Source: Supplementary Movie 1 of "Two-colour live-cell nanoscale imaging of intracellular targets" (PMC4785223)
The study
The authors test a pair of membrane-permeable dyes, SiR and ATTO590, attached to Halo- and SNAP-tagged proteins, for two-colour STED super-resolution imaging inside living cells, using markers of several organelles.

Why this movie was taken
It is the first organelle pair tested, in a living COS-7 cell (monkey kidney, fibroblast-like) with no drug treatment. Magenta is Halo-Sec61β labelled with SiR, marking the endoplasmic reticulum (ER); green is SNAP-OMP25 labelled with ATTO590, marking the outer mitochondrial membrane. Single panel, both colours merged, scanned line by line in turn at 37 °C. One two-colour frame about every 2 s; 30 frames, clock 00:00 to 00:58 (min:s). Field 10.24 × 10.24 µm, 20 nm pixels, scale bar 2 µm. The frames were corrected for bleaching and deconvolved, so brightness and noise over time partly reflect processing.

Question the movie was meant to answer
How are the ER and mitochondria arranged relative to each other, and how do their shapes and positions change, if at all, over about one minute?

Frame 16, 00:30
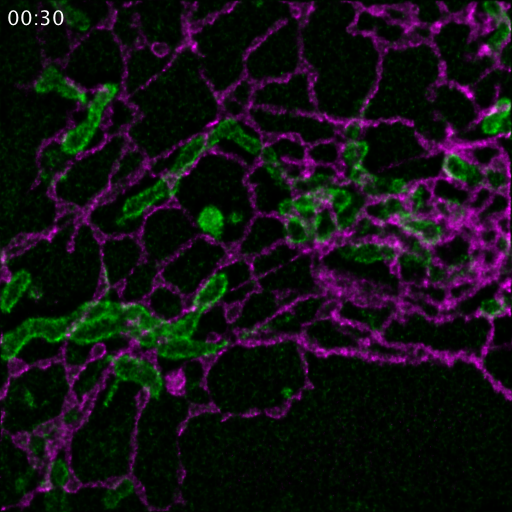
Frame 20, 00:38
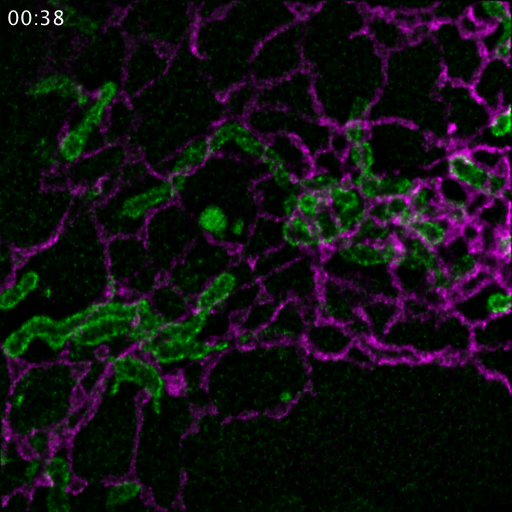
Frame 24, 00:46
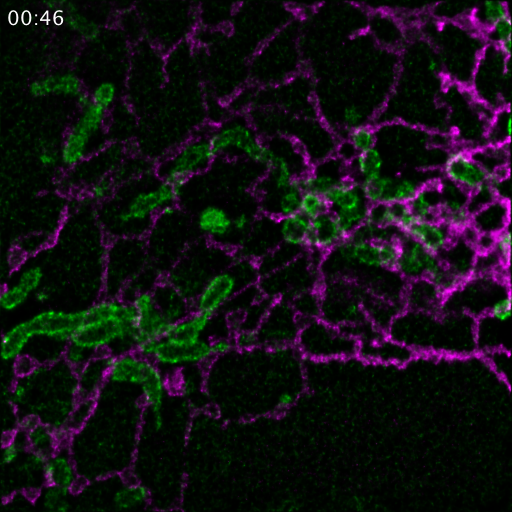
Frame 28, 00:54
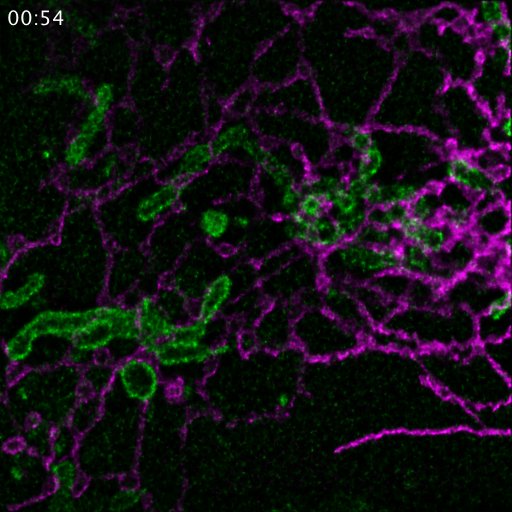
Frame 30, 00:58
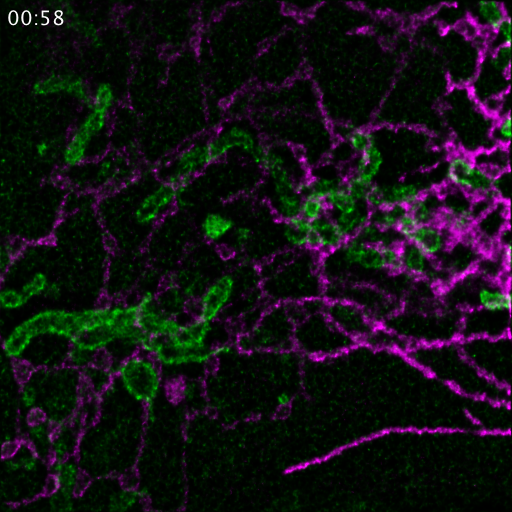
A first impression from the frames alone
An ER brightness gradient may be an accidental photobleaching test of ER supply. Seen: Sec61β is fairly even at first, then left-side ER fades while right-edge ER and the newly arriving corner tubules look brightest. OMP25 on the left does not fade to the same degree. Established: Sec61β diffuses along continuous ER, whereas each mitochondrion is a closed pool, and bleach correction rescales the whole image. Inference: unbleached Sec61β may flow in from ER outside the field on the right, making brightness a map of connection and supply. The bright corner tubules may be membrane newly arrived from there. Focus tilt could add to the gradient.

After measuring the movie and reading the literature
Fresh ER label may flow in during bleaching
In three bleach-corrected ER movies the ER dims unevenly, staying brighter along some borders of the filmed patch, and in one movie bright new tubules enter from outside, as expected if unbleached ER membrane and protein move in, although uneven laser exposure is not excluded.

Raw intensities, a rotated field and z-stacks are not available, so the cause of this gradient is inferred. The fading itself is real. In the main movie (one cell), Sec61β tubules within 1.3 µm of the right edge end at 1.41 times their starting brightness, while the left half falls to about 0.6-0.8. The authors rescaled every frame and the whole-image mean hardly moves, so the rise is relative. Left tubules lose a third or more of their integrated signal without widening, which argues against defocus; a reversible dip at frames 6-9 is separate.

A growing gradient appears in 3 of 3 ER movies. It is not at every border: of 12 borders crossed by ER, 5 stay clearly bright, 3 weakly and 4 do not, and the top of Movie 7 is its darkest band. Inflow would therefore have to be uneven. The bright side is right in the main movie, left and top in Movie 6, left and bottom in Movie 7, which speaks against one fixed lighting pattern. Against that, the SiR channel is left-bright in all three movies from the second set-up, including the non-ER Movie 5, whose ATTO590 channel is flat. Uneven exposure therefore remains a serious rival. A bleaching-and-diffusion model fits with D 0.34-1.3 µm²/s, overlapping 1.3 for an ER membrane protein in COS-7, but an almost reservoir-free version fits nearly as well, so this is only consistency.

The corner tubules are the firmest part: one event, seen to enter from outside at frame 25. They stay at about 90-155 from base to tip while old ER beside them is 34-46, and match right-edge ER rather than exceeding it. New ridge on the left is as dim as its surroundings (2 of 2 regions), although new ridge in 1 of 4 regions is brighter. Brightness therefore mostly reports where membrane came from.

Two parts of the first reading are narrower. Mitochondria show no right-high gradient, yet 2 of 7 boxes fade, and they carry another dye; SiR is steeper in both dye arrangements. A map of individual connections was not tested.

The paper's text as read, Figs 1 and 4 and Supplementary Fig 7 do not report this. ER exchange is well known. What remains is a probable, accidental example, and a warning against reading late brightness in corrected movies as protein amount.

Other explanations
1. Uneven laser exposure or illumination over the scan field: about 17%. For: left is the bright SiR side in Movies 5, 6 and 7 (3 of 3, same set-up), and Movies 5 and 7 share a bright bottom (1.22, 1.67); freshly entering tubules would look bright under this rival too. Against: top and bottom trade places between Movies 6 and 7 (top 1.19 and 0.29; bottom 0.72 and 1.67); the main movie is brightest on the right; ATTO590-clathrin in Movie 5 is flat (0.96-1.03). The main movie used a different laser and temperature set-up, which has no exact control movie.

2. Focus tilt or drift: about 5% as sole cause, a likely contributor. For: reversible dip at frames 6-9, haze at upper left. Against: tubules on the left narrow rather than widen, lower-left ER fades too (504 to 313).

3. More or overlapping ER on the right: about 8% as main cause. For: the right is crowded and gains width and integrated signal. Against: single corner tubules are as bright.

4. Bleach correction and deconvolution: cannot make a spatial gradient by themselves, but certainly produce the apparent rise and amplify noise.

5. Directed flow rather than diffusion through the standing network: not separable; advection is seen only in the corner tubules.

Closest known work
Nearest, opened in passages: PMC10432226. Same: an ER membrane protein spreads through connected ER of COS-7 cells over micrometres in tens of seconds, effective D about 1.3 µm²/s. Differs: deliberate photoactivation, not accidental bleaching. Left as new: only that routine STED bleaching seems to reveal it, and one event of bright membrane entering a bleached field.

PMC7450044, opened in passages: SiR-Halo protein (Smo-Halo) bleaches within 1 min in STED, with FRAP recovery in about 10 s. No gradient across the field in passages read.

PMC6314542, opened in passages: live ER STED with similar fields and bleach-corrected videos; no inflow in passages read.

PMC11935122, opened in passages: low-dose ER STED; no inflow in passages read.

Search openings only, not opened: PMC9440750 (FLIP across the ER), PMC3415426 (bleaching during capture in FRAP models).

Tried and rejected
Fixed scanner pattern: weakened, not rejected (bright sides change between movies, but SiR is left-bright in Movies 5-7). Defocus by tubule width: rejected as main cause. 'New tubules are always brighter': not supported in 3 of 4 regions, true in 1 of 4. Background speckle as an absolute bleach factor: unreliable. Unique D: not identifiable. Membrane against lumen mobility from the dye swap: no claim, steepness follows the dye (SiR steeper in 2 of 2). Rule that every ER-crossed border stays bright: rejected, 4 of 12 do not. Golgi movies not opened.

